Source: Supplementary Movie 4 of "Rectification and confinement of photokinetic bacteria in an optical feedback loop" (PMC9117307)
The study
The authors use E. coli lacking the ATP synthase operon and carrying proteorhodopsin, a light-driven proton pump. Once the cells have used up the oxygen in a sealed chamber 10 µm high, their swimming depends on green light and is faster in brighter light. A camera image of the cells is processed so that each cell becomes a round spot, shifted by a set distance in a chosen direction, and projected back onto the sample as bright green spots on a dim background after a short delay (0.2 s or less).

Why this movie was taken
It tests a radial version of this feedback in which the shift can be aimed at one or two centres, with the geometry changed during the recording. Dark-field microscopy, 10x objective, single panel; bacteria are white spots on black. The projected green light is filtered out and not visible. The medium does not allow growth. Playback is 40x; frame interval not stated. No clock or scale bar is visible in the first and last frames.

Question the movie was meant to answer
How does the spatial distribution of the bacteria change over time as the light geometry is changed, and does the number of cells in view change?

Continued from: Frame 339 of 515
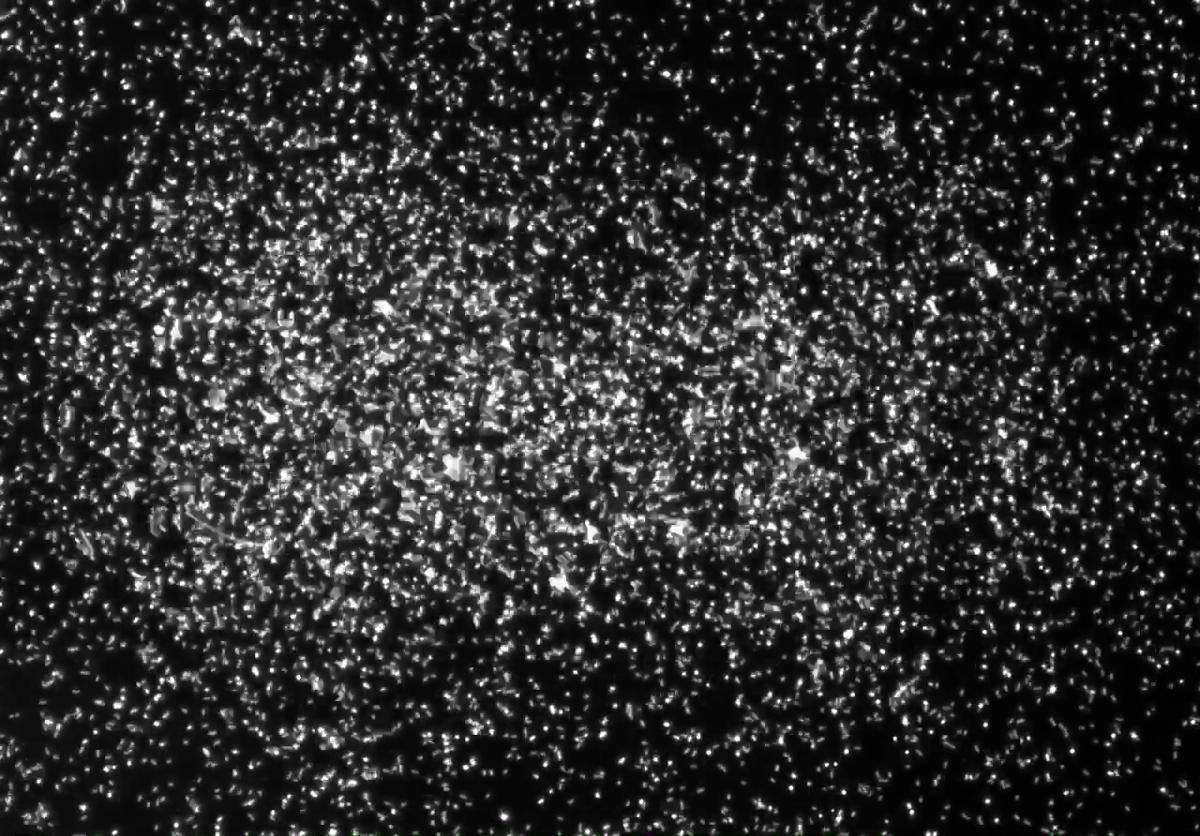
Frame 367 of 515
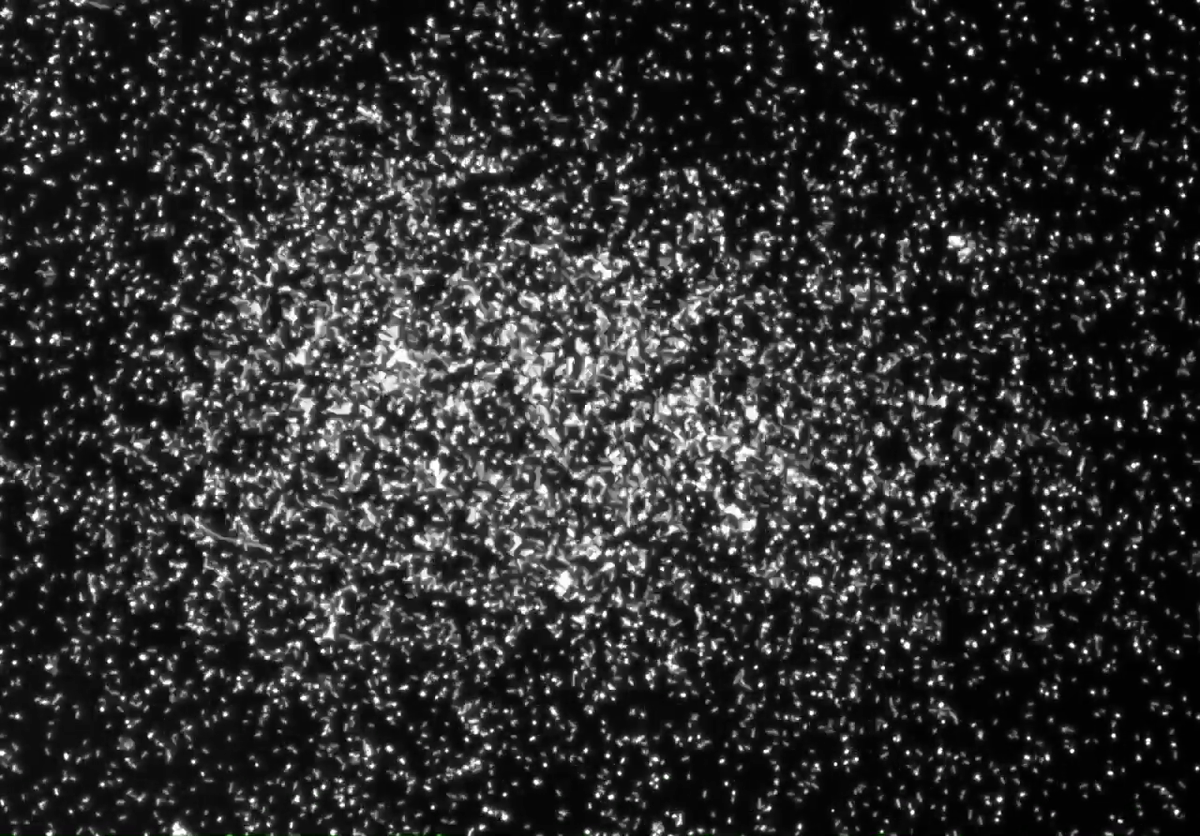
The merged population is now contracting into one central crowd, so cells are being gathered inward, not just spreading into the old gap. Density gradually rises across the middle as both outer flanks thin. The left margin withdraws toward the lower-left filament, leaving it among fewer neighbours, and the right side of the cloud draws in, leaving a bright clump in sparse surroundings. Passive spreading would have flattened the middle and filled the flanks, so the continued narrowing strengthens the case that the feedback is aimed at one centre again, making cells faster on headings toward it.

The crowd is not yet round. Its core is oblique and patchy, and a lobe remains at the upper left, probably a remnant of the two-crowd pattern that random turning and a small speed bias take time to erase. The filament and the clump near the midline barely move, so bulk flow remains unlikely. No clear change in total number is evident.

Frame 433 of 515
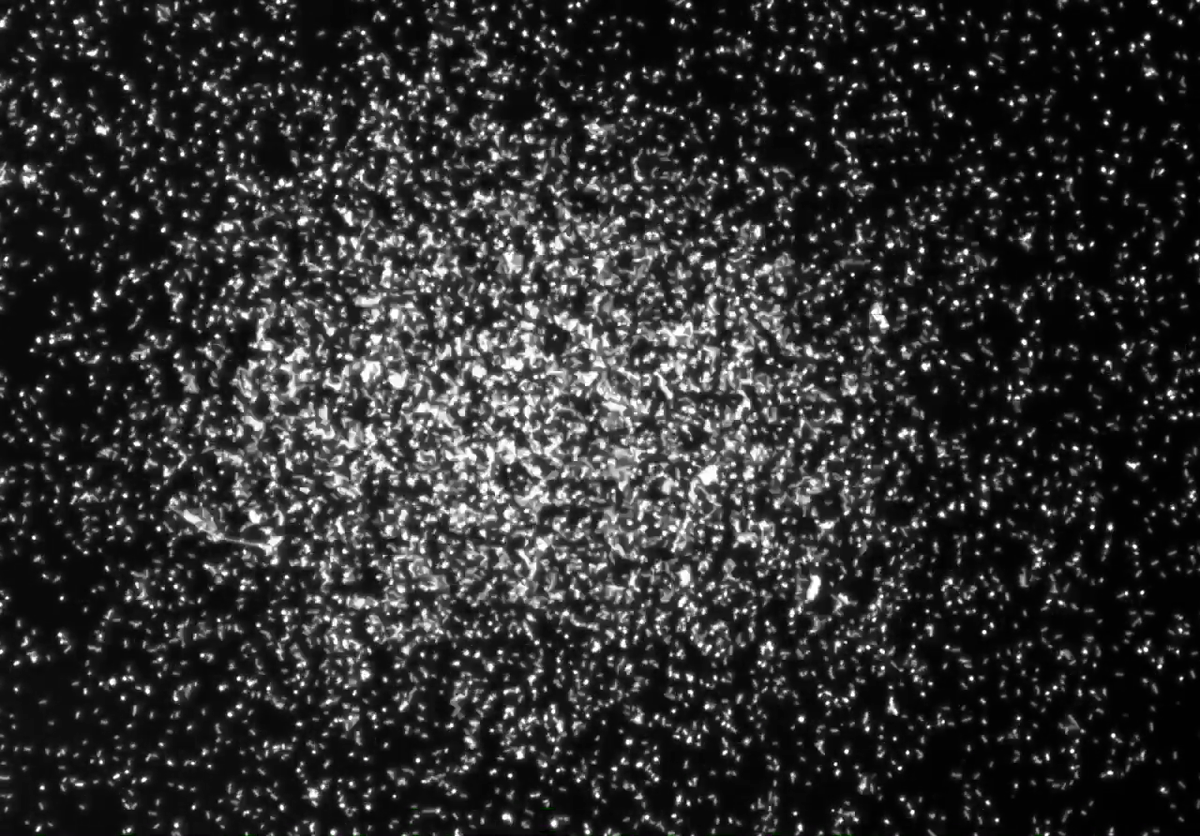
The population has rebuilt a single crowd, so the split into two was reversible, but the crowd is still gathering and remains wider than tall. The oblique core and upper-left lobe blend into a fuller centre while both flanks keep thinning. Contraction slows without stopping: the population's spread along the old axis of the split falls by about 14% over the interval and is still falling at its end, with patches flickering inside the crowd. Cells are therefore probably still faster on headings toward one centre, with inward drift still slightly ahead of random spreading. Motility and the light response must have survived the changes of geometry.

The bright clump beyond the right flank also creeps inward, perhaps carried by motile members or nudged by neighbours. The clump near the old midline stays put until late, then comes loose and shifts a short way into the crowd, so it was an attached aggregate that has now probably detached. The lower-left filament, now with a bright cluster of cells at its outer end, barely moves, which still argues against bulk flow. No clear change in total number is evident.

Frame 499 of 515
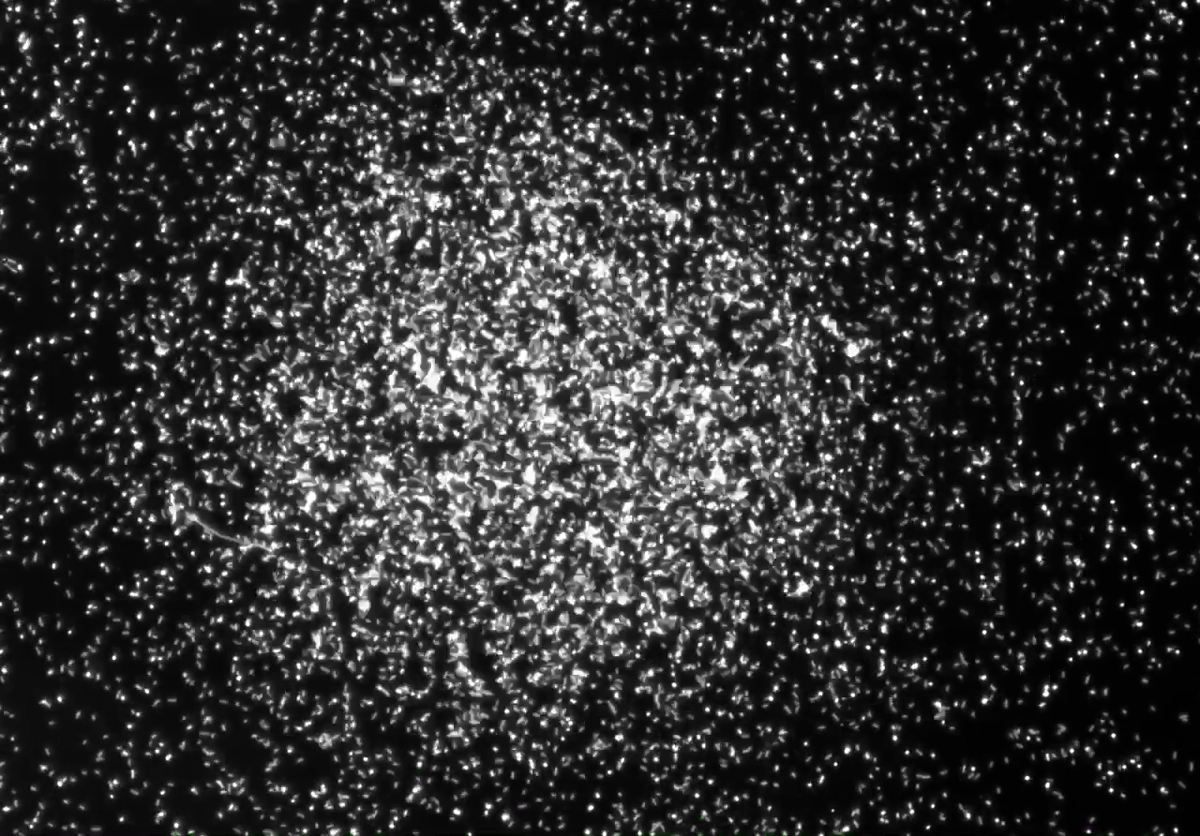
The single crowd is still slowly contracting and rounding. Its flanks draw in, with the population's spread along the old axis of the split falling by a further 7%, while density along the midline rises by about a tenth and the upper and lower parts fill. A core that was clearly wider than tall is now nearly round. That is probably the last trace of the sideways split being erased as the bias gathers cells around one target and random turning mixes them. Dense patches keep forming and dissolving inside the crowd, so it remains a population of swimming cells and not a frozen aggregate.

The crowd again resembles the broad starting accumulation. Although it is still tightening a little, it does not collapse onto its centre, which suggests that the same limits on packing still apply. The clump at the right flank first slips outward, then edges farther inward, whereas the lower-left filament stays anchored as the bright cluster at its outer end loosens, so bulk flow remains unlikely. No clear change in total number is evident, consistent with redistribution without growth.

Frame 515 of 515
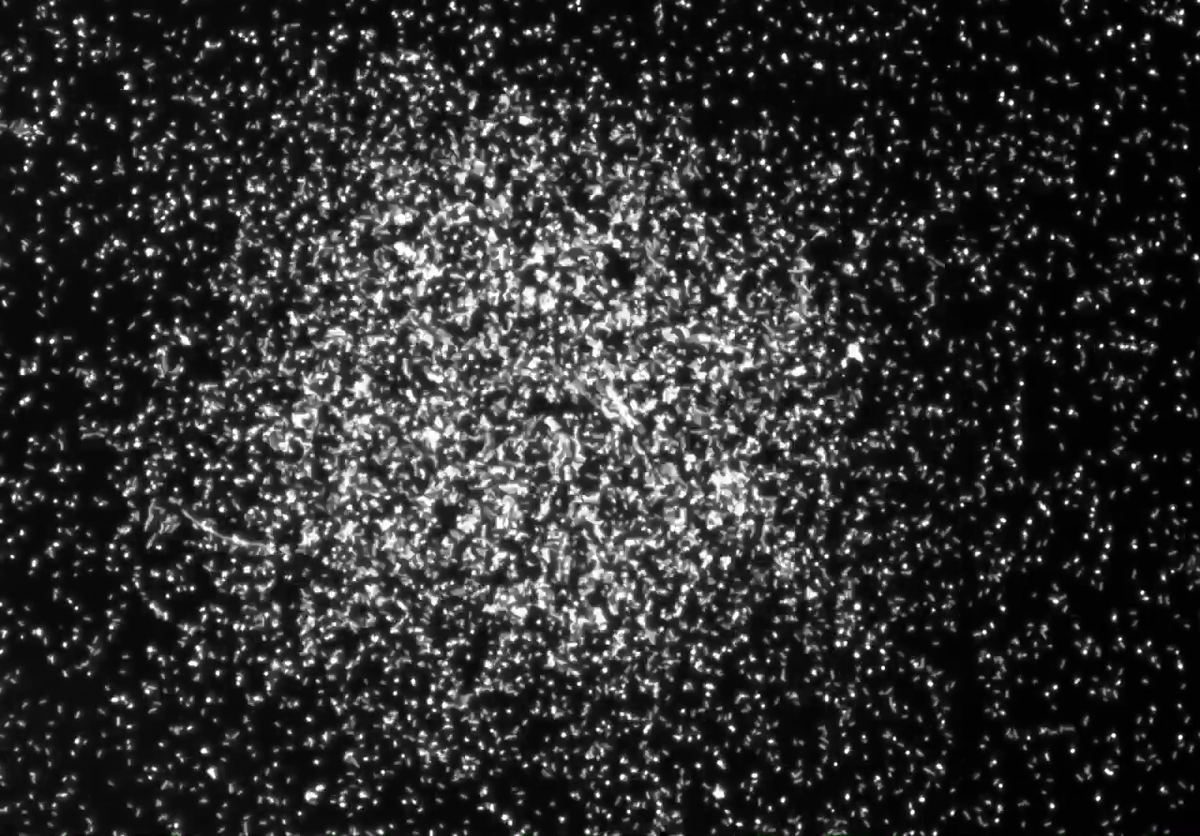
The single crowd does not visibly change in position, breadth or peak density over this short interval. Individual dense patches and small voids inside the crowd still appear and vanish, so cells keep swimming and exchanging places, with inward drift probably now close to balancing random spreading. Contraction had continued until just before, so the recording may end as the crowd reaches balance, and it is too short to show how long that lasts. The lower-left filament and the clump at the right flank both hold their places.

Over the whole movie, one crowd became two and then one again, each time by gradual migration. The two-crowd stage reached a clear plateau, whereas the final crowd tightened slowly almost to the end, finishing slightly narrower than the starting one and a little toward the side that had held more cells. That fits a small, light-dependent speed bias whose target was moved, although the light itself is not visible here. Total scattered light stays within about 4% of its average after the opening frames, so the number of cells in view is roughly constant, as expected without growth, although small exchanges across the open edges cannot be excluded.

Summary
Each E. coli cell runs its flagellar motors on protons pumped by proteorhodopsin, so it swims faster in brighter green light. A light spot displaced toward a target should make headings toward that target faster, turning random swimming into net drift without the cell sensing direction.

Real times cannot be given because the frame interval is unknown. At frame 1 the cells form one broad crowd. From about frame 20 to 25 it begins to widen, by frame 55 cells are leaving its middle, and by frame 101 two rounded crowds have gathered. From about frame 167 to 283 the crowds nearly hold their places while dense patches inside them come and go, which suggests drift balanced by random spreading. The crowds then approach each other, join by frame 339, contract inward by frame 367 and form a single crowd by frame 433, which keeps narrowing and rounding until about frame 500. A filament and many immobile single cells keep their places throughout, which argues against bulk flow. Switches from one target to two and back are inferred, since the projected light is filtered out.

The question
The movie answers the first part clearly: the bacteria redistribute from one crowd to two (mainly frames 20 to 145), hold that pattern (about 167 to 283), then return to one crowd (about 283 to 433) that goes on tightening slowly to about frame 500. Each change is gradual and reversible. The link to the light geometry is only partly shown, because neither the pattern nor the switching times are visible and this movie has no feedback-off period. In two companion recordings from the same study, crowds disperse once the feedback is labelled off, which supports the link.

For the second part, the number of cells in view is roughly constant. Total scattered light stays within about 4% of its average after the opening frames, with a shallow dip of about 3% around frames 240 to 360 that is mostly recovered by the end. The same measure doubles in a companion recording as cells gather from outside the view, so a large change would have shown. Overlapping cells and open edges leave room for small exchanges.

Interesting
1. The left crowd stays fuller than the right throughout the split, with about 65% of the scattered light. The region left of the later gap already held about 63 to 65% before the split, so each crowd probably kept the share it captured, with little net exchange. Immobile cells look only slightly brighter on the left, so uneven illumination explains little of it. Starting from a centred crowd and tracking crossings would test this.

2. The crowds stay broad. The feedback may set that width, since in a companion recording a sparser population filled discs that shrank with the chosen confinement radius. Random turning, light delay and overlapping light spots could also contribute. Varying cell density, spot size and delay separately, while measuring speed against heading, would separate them.

3. About a third of the cells left in the gap do not move at all. They probably set a floor that the feedback cannot clear. Other work on light-driven E. coli found that about half of the scattered signal did not respond to light, attributed to non-motile or insensitive cells and stray light [PMC6092124]. Clumps behave differently: one in the right crowd moves outward between about frames 323 and 343, against the migrating cells, which suggests motile members or collisions. One near the midline stays put until about frame 424, then detaches. Labelled non-motile cells and inert beads would distinguish these causes.

